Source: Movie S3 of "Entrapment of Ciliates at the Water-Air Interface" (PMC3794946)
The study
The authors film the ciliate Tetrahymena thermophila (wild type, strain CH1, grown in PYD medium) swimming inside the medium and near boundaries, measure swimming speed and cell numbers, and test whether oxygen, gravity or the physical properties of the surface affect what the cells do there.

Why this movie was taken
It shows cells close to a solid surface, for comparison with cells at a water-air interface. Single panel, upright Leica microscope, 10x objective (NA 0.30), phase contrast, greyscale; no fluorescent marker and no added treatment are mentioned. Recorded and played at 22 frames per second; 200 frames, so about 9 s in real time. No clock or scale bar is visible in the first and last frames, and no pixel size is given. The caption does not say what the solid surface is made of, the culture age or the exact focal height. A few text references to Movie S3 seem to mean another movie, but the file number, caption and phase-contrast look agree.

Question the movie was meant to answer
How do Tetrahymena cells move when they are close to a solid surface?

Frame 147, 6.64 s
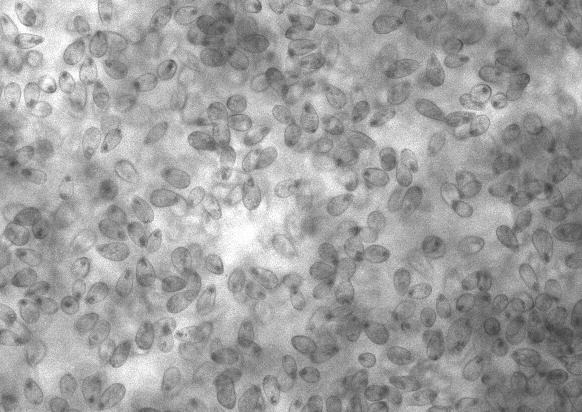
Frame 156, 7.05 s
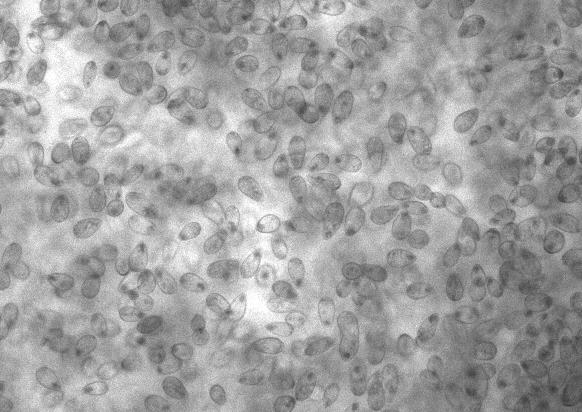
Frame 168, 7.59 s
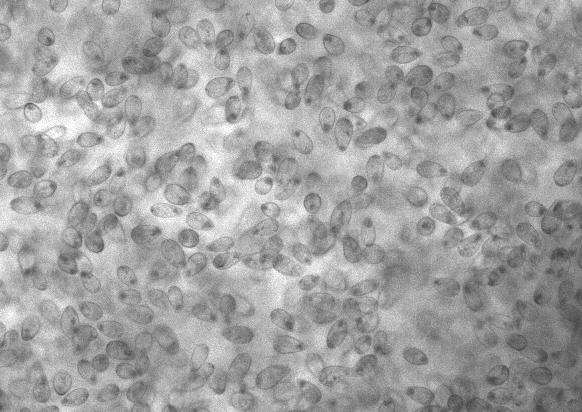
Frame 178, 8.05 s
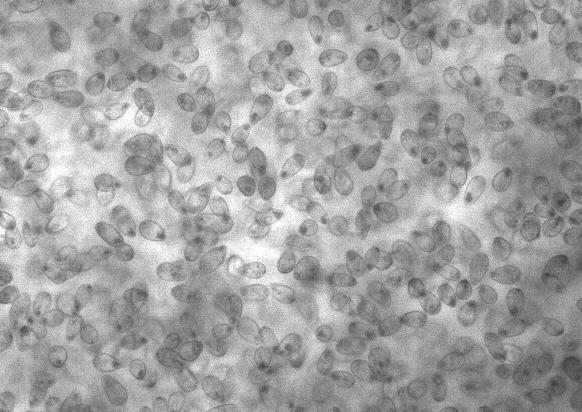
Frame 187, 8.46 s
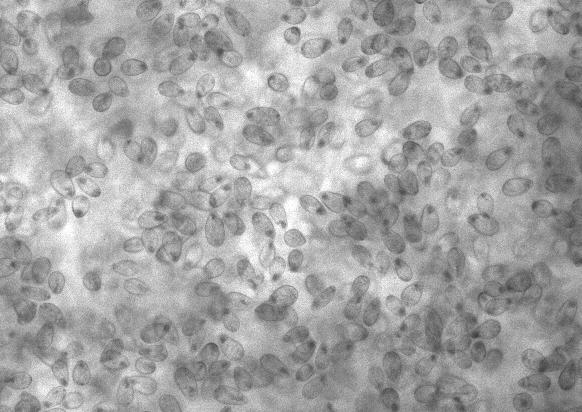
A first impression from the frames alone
Cells lying flat near the wall almost stall and slowly pivot while neighbours keep full speed. Seen: one profile cell creeps about half a body length in 0.41 s with its dark end pointing steadily one way. Another advances about a quarter of a body length in 0.46 s while that end swings roughly 30-45 degrees. Close neighbours run at ordinary speed, and the bodies stay in profile, so end-on swimming and still local fluid explain this poorly. Known: wall contact can suppress ciliary beating in related ciliates (PMC6284593). Inference: some cells may have part of their ciliature against the wall, giving short individual holding episodes. Weak thrust, wall drag or a cell-cycle or feeding state could look the same. Only a small minority of cells does this, which suggests a transient state.

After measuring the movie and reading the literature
One "stalled" ciliate gyrates; the other briefly turns
Of two Tetrahymena cells thought to stall near a wall, one (1 of 2) is really swinging to and fro while gaining little ground, and the other (1 of 2) does slow for under a second, turns about 100 degrees and moves off at ordinary speed; neither event could be tied to the wall.

What could not be tested comes first. Cell height above the wall and ciliary beating are invisible, and no recording away from all interfaces is available. The idea that cilia pressed on the wall hold these cells is therefore untested, and what follows concerns two cells only.

The reader saw two profile cells that almost stalled while neighbours cruised. I took the slowest cleanly tracked profile cell in each window and followed it frame by frame. The net displacements were read correctly: 0.43 body length over frames 147-156 and 0.29 over 168-178. A near-stall holds for one of the two.

The first cell keeps travelling. Its body rocks through 72-77 degrees and back, twice in about a second, while its centre moves 2.6 px per frame in the cited window and 3.3 over the longer one. That is the slow side of the tracked crowd, near the 10th and 25th percentiles, but not a stop. The sampled stills missed the steepest swing, so its dark end looked steady. In one cycle it clearly pivots about its rear half; in the second that is not clear. Tetrahymena swims on helices at a turning rate of this order, although with a much longer pitch, and can gyrate about its posterior end. Depth would be needed to choose.

The second cell really is slow. From about frame 160 to 178 it creeps at 0.7-1.6 px per frame. Its axis turns 109 degrees between 171 and 182, and from 178 to 182 it leaves at 4.3 px per frame. I saw no backward phase, so it is not a proven avoiding reaction. Neighbours overlap it during part of the episode.

Among 406 tracks, low net speed was seen in 50 and low path as well in 3, with no separate stalled group. Tracking was biased and noisy, so these are not rates. At the water-air interface slow cells are common, but they are trapped by different physics, so that neither supports nor refutes a solid-wall effect.

The source paper says only that cells swim away easily from the solid surface and plots nothing from this movie (Figs 2, 4 and 5). Helical swimming, posterior gyration, slowing near walls and reorientation at contact are published. The wall-holding mechanism cited by the reader produces sliding along glass, which was not seen here.

Verdict: observation partly confirmed, interpretation not supported, and most likely ordinary swimming and turning.

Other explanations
Wall contact suppressing some cilia (the reader's idea), about 10%: for, it is described for ciliates on glass (PMC6284593), T. thermophila can move randomly after hitting cover glass (PMC8531007), and cell 2 is briefly slow in profile; against, that mechanism yields sliding, its model's stop is nose-on to the wall, and cell 1 keeps travelling. Not tested: height and cilia are invisible. Crowd contact as the sole cause for cell 2, about 12%: for, cells overlap it at frames 161-170 and 182-186; against, it stays slow at 173-178 with no obvious contact. Lubrication drag, about 6%: for, T. thermophila slows between converging plates (PMC5832702); against, cell 2 recovers within a few frames. Dividing, feeding or weak cell, about 2%: prompt recovery argues against it. Identity switch: unlikely in the cited windows, crops are continuous. End-on view: unlikely, both outlines look elongated in the crops; the fitted axes alone do not prove it because the fit was size-constrained.

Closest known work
Nearest: PMC5832702 (passages opened): T. thermophila between converging plates slow down, and about 18% of 334 trajectories show an avoiding reaction (swim back, gyrate about the posterior end, resume forward). Same species, slowing and gyration; differs in wedge geometry, dilute cells and backward swimming. PMC8531007 (passages opened): free T. thermophila swim on right-handed helices, and some move straight or randomly after hitting cover glass; similar turning rate, longer pitch, no stall in the passages read. PMC6284593 (passages opened): beating suppressed at a wall makes Paramecium and T. pyriformis slide; no sliding seen here, cilia not visible. PMC10206458 (passages opened): Paramecium reorients spontaneously and at obstacles; other genus. PMC8622496 (passages opened): T. pyriformis accumulates at interfaces; population level. PMC3657412 (search summary only): repelled T. thermophila jerk, circle or spin. Left as new: at most one pause-and-turn without a visible backward phase (cell 2).

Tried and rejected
Local correlation over a 5-frame lag to find stationary cells: mostly end-on or turning cells. Automatic patch tracking for stall counts: gives a crowd scale, but several slowest tracks are spurious, so no stall rate is claimed. First ellipse fit collapsed onto narrow shapes and was replaced by a size-constrained, hand-seeded fit; cell 2 fits stay noisy at 163-170 and cell 1 fits are poor at 155-158. Longer tracks: 67 with at least 15 frames, median net/path 0.64, 10th percentile 0.27, so low straightness is not rare among trackable cells. Turning range hardly depends on net speed (correlation -0.13; medians 60, 60, 48 deg from slow to fast), so slow tracks are not specially pivoting.

